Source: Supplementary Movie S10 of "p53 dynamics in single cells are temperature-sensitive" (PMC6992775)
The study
The authors use a clonal A549 human lung carcinoma line stably expressing p53 fused to the yellow fluorescent protein mVenus, plus a histone H2B-mCerulean nuclear marker. They hold cells at temperatures from 33 °C to 41 °C, with or without 10 Gy X-rays to damage DNA, and follow p53 by time-lapse microscopy.

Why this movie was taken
It belongs to the 41 °C pair (S9 and S10), with cells kept at 41 °C for 14 h beforehand and during filming. One movie of the pair is probably irradiated and the other untreated; the caption does not say which, so the treatment here is unsure. Single panel, one channel: green is most likely p53-mVenus (brighter means more p53); the nuclear marker does not appear to be shown. Widefield, 20x objective, one frame every 15 min, 97 frames, about 24 h. No clock or scale bar is visible in the frames seen.

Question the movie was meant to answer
How does the p53 signal in individual nuclei behave over 24 h at 41 °C, and how similar are the cells to one another?

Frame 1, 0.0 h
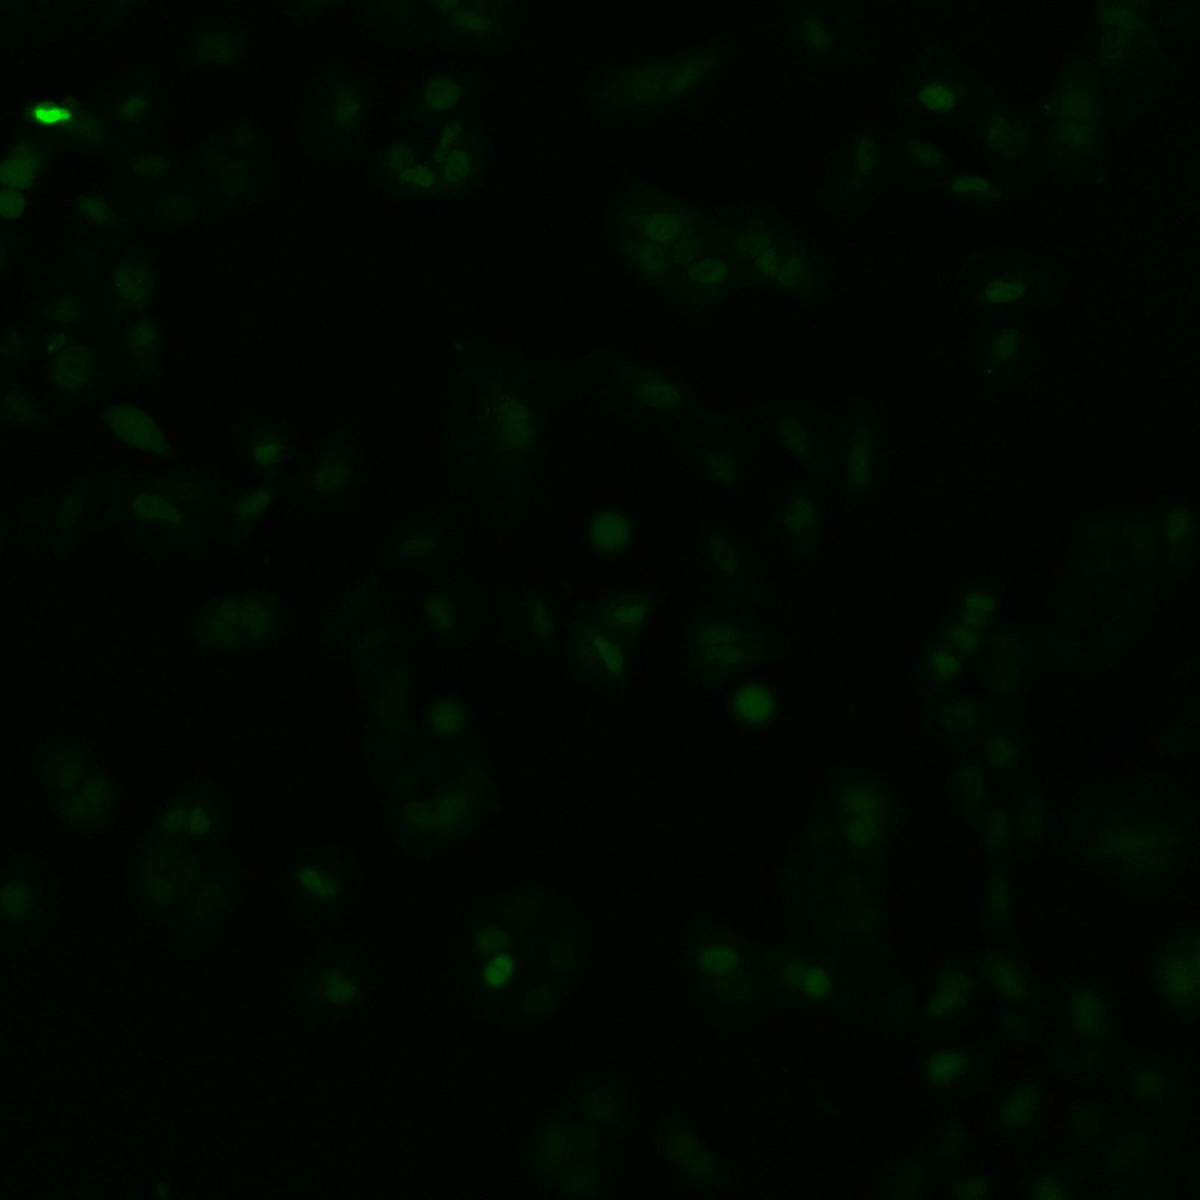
These A549 lung carcinoma cells carry p53-mVenus, so each nucleus reports its own balance between making and destroying p53. From other work, p53 is made continuously, but Mdm2, an E3 ligase that p53 itself switches on, tags it for the proteasome and keeps it low. DNA breaks activate ATM, which loosens Mdm2's grip. p53 then rises, induces more Mdm2 and falls again, often in repeated pulses, while p21 and other targets halt the cell cycle. Heat could alter the synthesis, folding, degradation or damage signalling in this loop, and the movie asks what p53 does after 14 h at 41 °C.

At the start most cells hold p53 at a low to moderate level, concentrated in oval nuclei above a faint cytoplasm, as expected for an imported transcription factor. The levels already differ: even neighbours within one cluster have unequal nuclei, so the cells do not share one p53 state. A few round cells fill evenly with signal and are probably mitotic, with the nuclear envelope gone, or detaching. One compact, far brighter object near the edge may be a dying cell. A single time point cannot separate basal variation from pulses caught at different phases, nor show whether these cells were irradiated.

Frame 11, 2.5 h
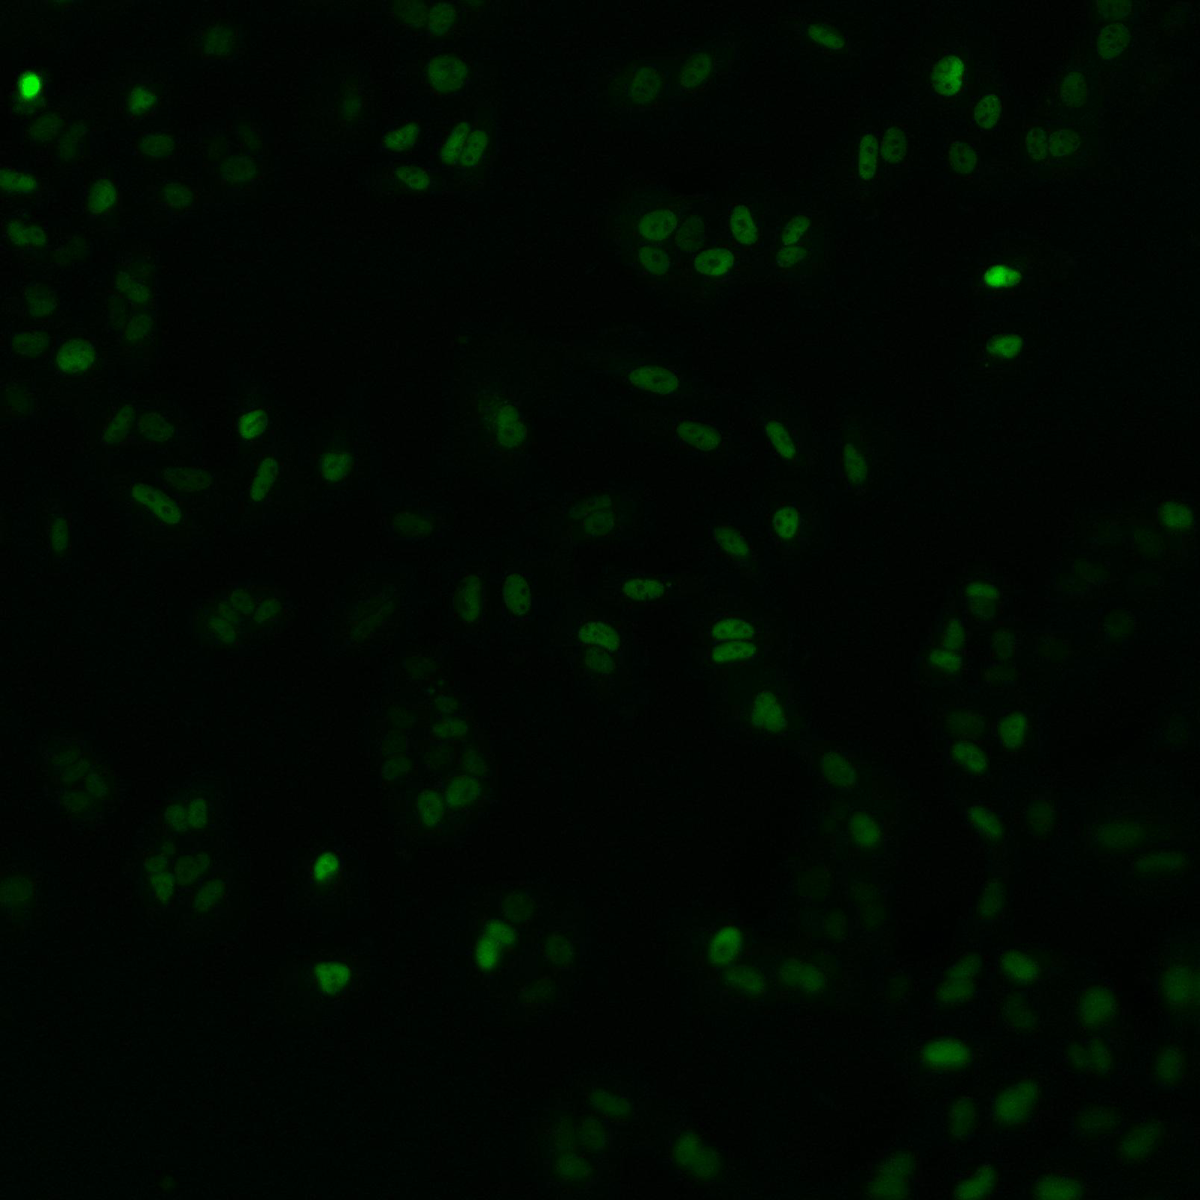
Nearly every cell is now accumulating p53 in its nucleus, so production has outpaced Mdm2-driven destruction. The rise starts with the first frames and is gradual and shared: a typical nucleus has nearly doubled by 2.5 h, while the cytoplasm stays faint, so the added p53 is imported or retained. Unlabelled gaps in many nuclei are probably nucleoli. Sharper focus exaggerates the gain, but still-blurred nuclei brighten too, so focus alone does not explain it.

A near-synchronous rise fits the start of an ATM-driven pulse after irradiation, but it does not identify the treated movie: nuclei in the companion 41 °C movie rise by a similar factor, so heat or imaging stress could drive it. The response is uneven: one cell of a pair beside an open gap climbs far above most others, while some clustered nuclei stay dim.

Several of the round cells were indeed mitotic. Two central ones each give two daughters by 0.5 h. A left-hand cell with p53-mVenus already spread through its elongated body at 0.0 h rounds up and divides by 0.8 h. These mitoses are prompt, so spindles still work at 41 °C at this stage. If irradiated, the cells had probably already passed the G2 checkpoint. One daughter pair remains dimmer than many neighbours.

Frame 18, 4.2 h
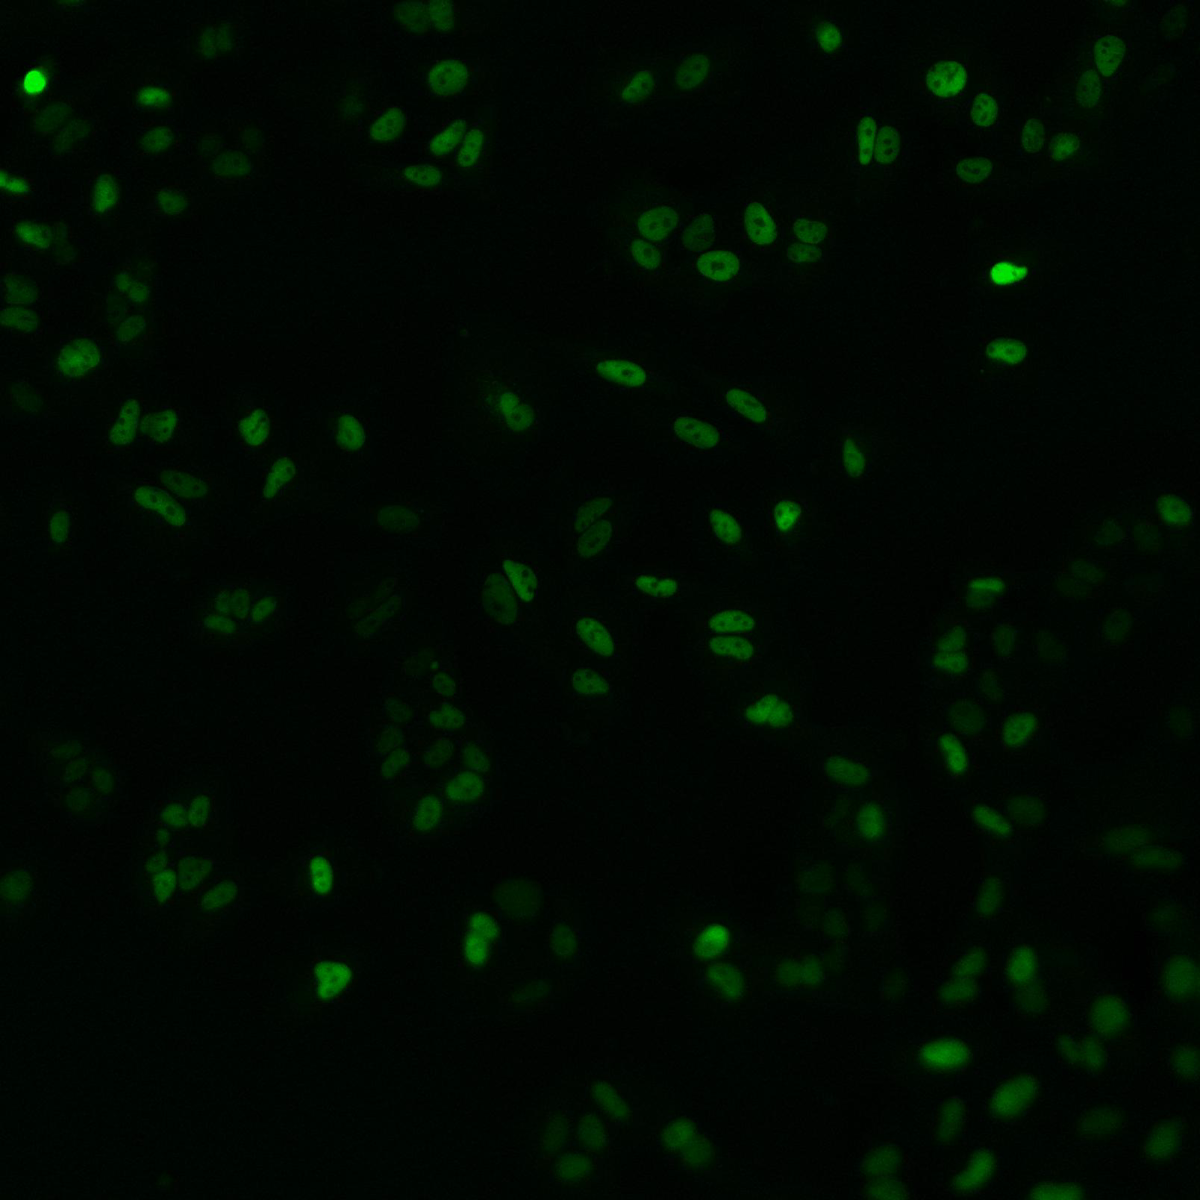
P53 is still climbing in essentially every nucleus and almost as fast as before, by about a third since 2.5 h, so synthesis still clearly beats Mdm2-driven destruction. Nuclear sharpness hardly changes after 3 h, so this gain is mostly real p53. In cells with a working feedback loop the first damage pulse should be turning by now: in a cooler, probably irradiated movie of this study it crests at about 2.5 to 3 h and has largely fallen by 4.5 h. Here no shared fall is visible, so either the first pulse is stretched or p53 is heading for a sustained elevation.

Some cells are catching up: the dim partner of a central pair now holds p53 closer to its neighbour's level. Others, notably in the crowded clusters, stay low, while the bright cell beside the open gap remains far above the rest, so cells largely keep their rank as they rise. Differences in damage, Mdm2 level or cell-cycle stage could produce this spread. I see no clear new mitosis, compatible with checkpoint arrest, but the interval is too short to establish it.

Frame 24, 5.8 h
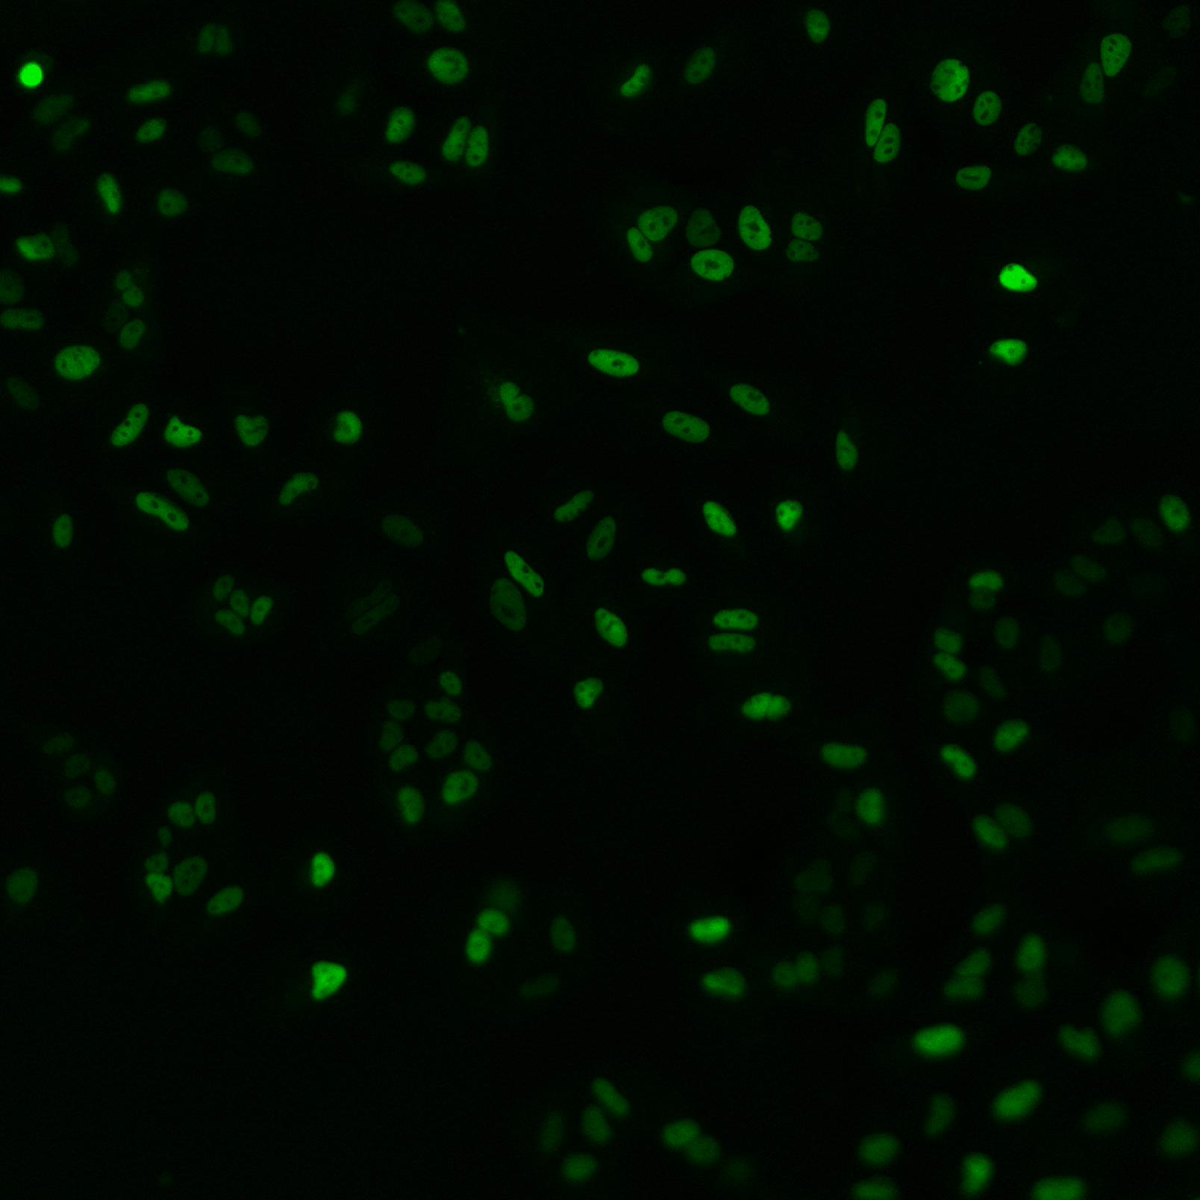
Most nuclei are still gaining p53, but more slowly: a typical nucleus adds little more than a tenth over this interval, and a few have already turned down, so synthesis and destruction are approaching balance at a raised level. mVenus is destroyed together with the p53 it is fused to, so a normally restored Mdm2 loop should have dimmed the nuclei. If these cells were irradiated around the start, a 37 °C-like first pulse would probably be falling by now, so a prolonged response gains some weight. Weak Mdm2 induction or heat-slowed degradation could explain it.

The cells mostly keep their rank: the one beside the open gap stays far above the others, while the crowded clusters stay dim, pointing to persistent differences between cells. A few nuclei become lobed and locally brighter as the cells move, which may reflect compaction more than new p53.

I still see no clear mitosis. In this many cycling cells some would be expected over the hours since 2.5 h, so checkpoint arrest is likelier, although heat alone could also slow division.

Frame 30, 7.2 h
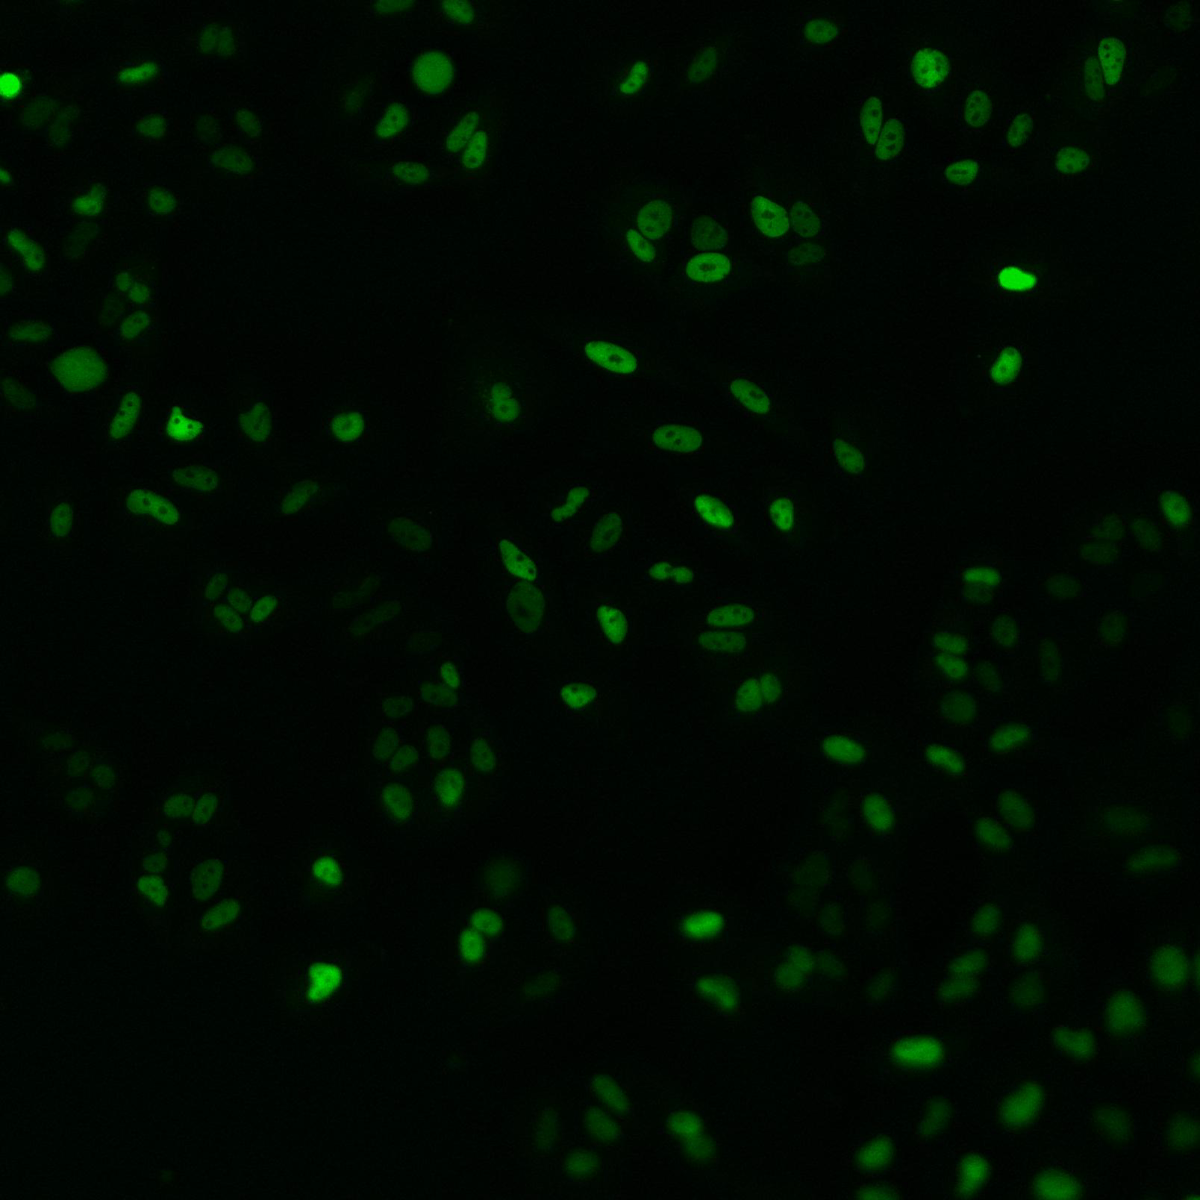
The p53 plateau holds, but two cells with clearly raised p53 have now entered mitosis. One, in the upper group, lost its nucleolar gaps and nuclear outline between 5.8 and 6.0 h, when p53-mVenus spread through the cell, which then rounded up. The other, in the left-hand group, did the same between 6.8 and 7.0 h. Such abrupt release of a nuclear protein into the whole cell is best explained by nuclear envelope breakdown. Both had had large nuclei, as expected in G2.

This weakens my checkpoint-arrest reading at 5.8 h: raised p53 does not stop every cell from dividing, and the case for irradiation is less secure. G2 cells could have slipped past a damage checkpoint, or may never have been irradiated. The first cell is still undivided after about 1.25 h, which is too short to call a mitotic delay.

Elsewhere, bright and dim cells mostly keep their rank and no shared fall appears, so the population is still holding p53 rather than completing a synchronous pulse.

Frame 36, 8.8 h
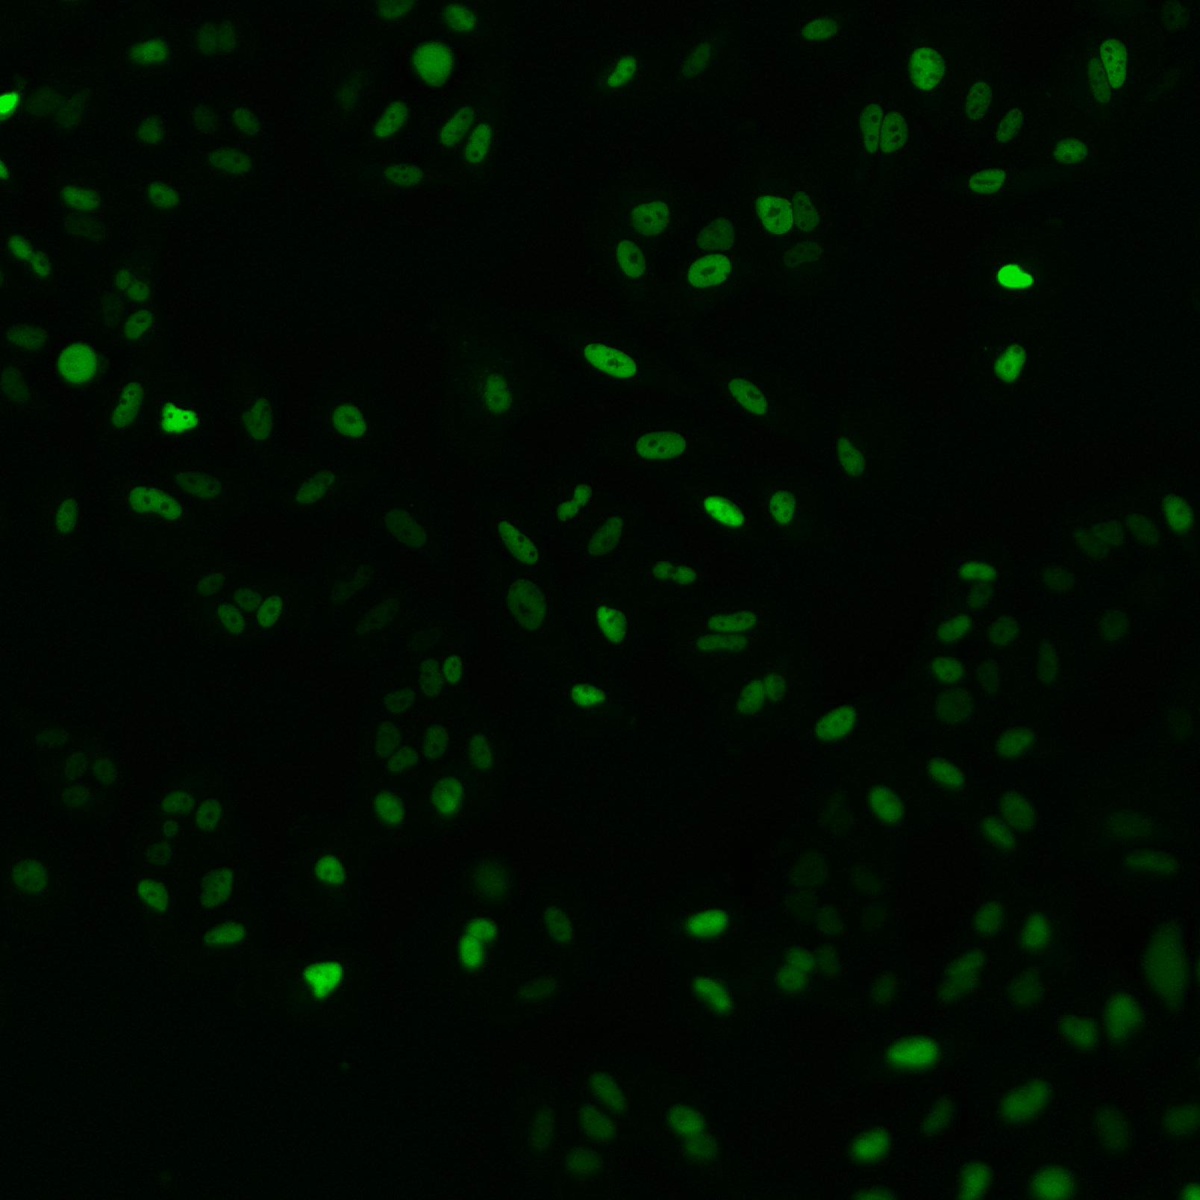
The population still holds p53 near its plateau: a few nuclei have dimmed slightly, but no clear shared fall has started, so Mdm2-driven destruction does not yet outpace synthesis. Cells drift individually instead. One central nucleus, rising steadily since the start, keeps climbing while its neighbours stay level or soften, and the cell beside the open gap remains far above them. Local control of p53, or some nuclear compaction, could explain this better than a synchronous pulse.

The two mitotic cells are now clearly delayed. The upper one remains rounded and undivided almost 3 h after its envelope broke down. The left-hand one has contracted into a compact sphere, still undivided after nearly 2 h. The cells that divided in the first hour of filming needed less than an hour, so the spindle checkpoint is probably holding these; heat damage to spindles or centrosomes, or unrepaired DNA, could be responsible. A third cell, toward the lower right, has probably just entered mitosis, its signal spreading through an enlarged, elongated outline, though blur there limits certainty.

